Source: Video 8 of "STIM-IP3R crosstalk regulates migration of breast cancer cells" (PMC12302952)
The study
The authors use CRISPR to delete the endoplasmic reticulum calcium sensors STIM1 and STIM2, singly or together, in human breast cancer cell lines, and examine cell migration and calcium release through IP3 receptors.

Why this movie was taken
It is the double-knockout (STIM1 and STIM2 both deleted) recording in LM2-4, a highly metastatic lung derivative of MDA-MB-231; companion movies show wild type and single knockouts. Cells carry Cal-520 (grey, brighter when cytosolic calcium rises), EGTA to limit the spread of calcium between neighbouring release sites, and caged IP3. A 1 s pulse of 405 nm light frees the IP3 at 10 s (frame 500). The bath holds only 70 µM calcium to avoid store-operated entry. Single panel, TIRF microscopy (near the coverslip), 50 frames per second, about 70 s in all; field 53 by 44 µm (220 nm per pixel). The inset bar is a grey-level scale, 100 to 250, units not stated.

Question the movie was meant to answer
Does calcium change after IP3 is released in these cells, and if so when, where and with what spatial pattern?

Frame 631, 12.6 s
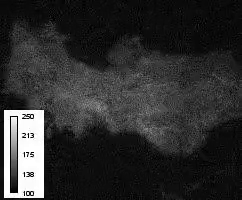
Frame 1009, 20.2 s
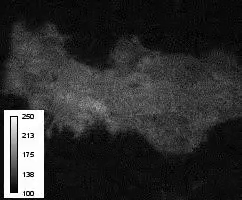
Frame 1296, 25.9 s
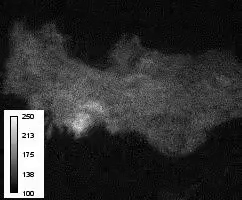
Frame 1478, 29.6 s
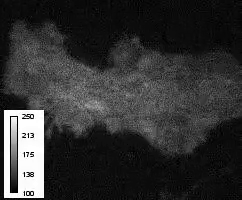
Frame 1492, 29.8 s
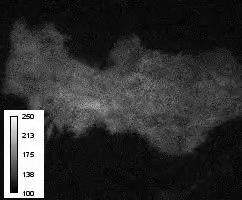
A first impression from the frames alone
The most active release site speeds up, falls silent for about 16 s as the plateau begins, then fires in a burst. The notes list puffs here at 12.6, 18.5, 22.7, 26.2, 29.5, 31.6, 48.0, 58.8, 60.1, 60.7, 61.7 and 65.5 s. The first five intervals are about 5.9, 4.2, 3.5, 3.3 and 2.1 s, shortening while Cal-520 climbs across the cell. A listed gap of about 16 s follows as the cell-wide level flattens near 32 s, and later four puffs come in 3 s. Random firing at a constant rate would not be expected to shorten its intervals in this ordered way, although the sample is small. Rising cytosolic calcium could sensitise the receptor cluster, and either calcium inhibition of the receptors or local store depletion could then silence it until SERCA recaptures calcium. The notes say this site fired about fourteen times, so about two puffs are not dated and could fall in the gap.

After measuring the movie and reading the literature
Calcium release site's "silence" contains clear puffs
A busy calcium release site in one breast cancer cell does not fall silent for 16 seconds as first noted: three flashes lie inside that gap, and the shorter pause that remains cannot be told from chance, in part because only every sixth frame was available.

The decisive test could not be run: only every sixth frame is available, so the 50 Hz record of this site remains unscored. What follows is one site in one cell.

The first reader described a release site that speeds up, goes quiet for about 16 s as cell calcium levels off, then bursts. The 12 listed puffs are real, though one sits at threshold; nothing comparable occurs before the light pulse.

The 16 s silence is not real. Three of 15 detected puffs lie inside it, at 41.8, 43.2 and 45.1 s. The 43.2 s puff is as large as the one at 48.0 s that was taken to end the gap, and is obvious in the frames. A second focus less than 3 µm away also fired at 33.8 s. The reader's own refuting condition is therefore met.

A shorter pause of 10.2 s remains. As the longest gap among 15 random puffs it is unremarkable (p 0.69). Measured as the 10 s after the largest puff it is borderline (0 of 15, p 0.06, window chosen afterwards). Large puffs across the cell also dip in that window, 14, 8, 11. Against a general pause, all detected events are 25, 25 and 25 in successive 10 s windows, and six active sites together give 9 of 67 puffs against 11.4 expected, p 0.27. The late burst is within chance.

The opening intervals do shorten, 5.9 to 2.0 s. Alone that is uncommon (p about 0.01 to 0.02), but a similar run anywhere has p 0.07 to 0.09 and the order fades as the threshold is lowered. Two of 20 sites in five movies begin so, against 0.17 expected. I take this as a weak, selected hint, partly explained by a rising puff rate after uncaging.

Sampling limits both points. Fig. S4C shows these puffs rising in about 50 ms and falling in about 80 ms, while kept frames are 120 ms apart; a simple simulation suggests about half are missed.

Mechanism is untested: no calcium store, IP3 or inhibitor was measured or changed at this site. Figs 5H and 5L show double-knockout puffs through the minute, and the passages read contain no interval analysis. Depletion-linked ending of puffs is known in HEK cells (PMC7253181), and random waiting times are a standard description (PMC3531454).

Conclusion: real puffs, no 16 s silence, timing not distinguishable from irregular firing. Score low.

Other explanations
1. Rising calcium or IP3 genuinely accelerates the site in the first 20 s. For: opening run and rising cell-wide count. Against: depends on threshold, selected after viewing, fragile to missed puffs. Neither calcium nor IP3 was varied. About 13%.
2. A shorter real pause of about 10 s after the largest puff or at the plateau, from calcium inhibition or local depletion. For: 0 of 15 puffs in that window; fewer large puffs cell-wide. Against: p 0.06 to 0.07 uncorrected; small-puff count unchanged; site x 17, y 79 fires 5 of its 13 puffs in the window; pooled p 0.27; the second-largest puff, at 60.7 s, is followed by another within 1 to 5 s. No luminal calcium measured. About 8%.
3. Movie artefact making the puffs. Against: no identical consecutive kept frames, little saturation, no negative events. Under 1%; codec smoothing may still hide weak puffs.

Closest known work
Nearest: PMC7253181 (passages opened): in HEK cells with caged i-IP3, puff flurries accompany the rising phase and cease before the peak through partial ER depletion, not cytosolic calcium inhibition. Same kind of preparation and the same proposed mechanism; here puffs continue through the plateau and the claim concerned one site. Nothing established is left as new.
PMC3531454 (passages opened): models puff waiting time as purely exponential with SH-SY5Y intervals, consistent with irregular firing.
PMC11937165 (passages opened): interval law with a recovery rate after each puff; this pattern not in the passages read.
PMC10754692 (abstract opening only): global spike intervals lengthen gradually; opposite direction, whole-cell level.

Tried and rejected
Full-rate timing: view_frames returns only kept frames, so not possible. Puff size predicting the next pause: r 0.47 at this site, -0.46 to 0.93 elsewhere, not pursued. Adding the neighbour focus: longest gap 9.2 s. Cell-wide pause at the plateau: pooled p 0.27. Unusually long gaps do occur elsewhere (p 0.05 or less at 3 of 20 sites), starting at 31.6 s in this cell, 20.6 s in v5 and 15.2 s in v6, so some sites are not constant-rate, with no common onset.

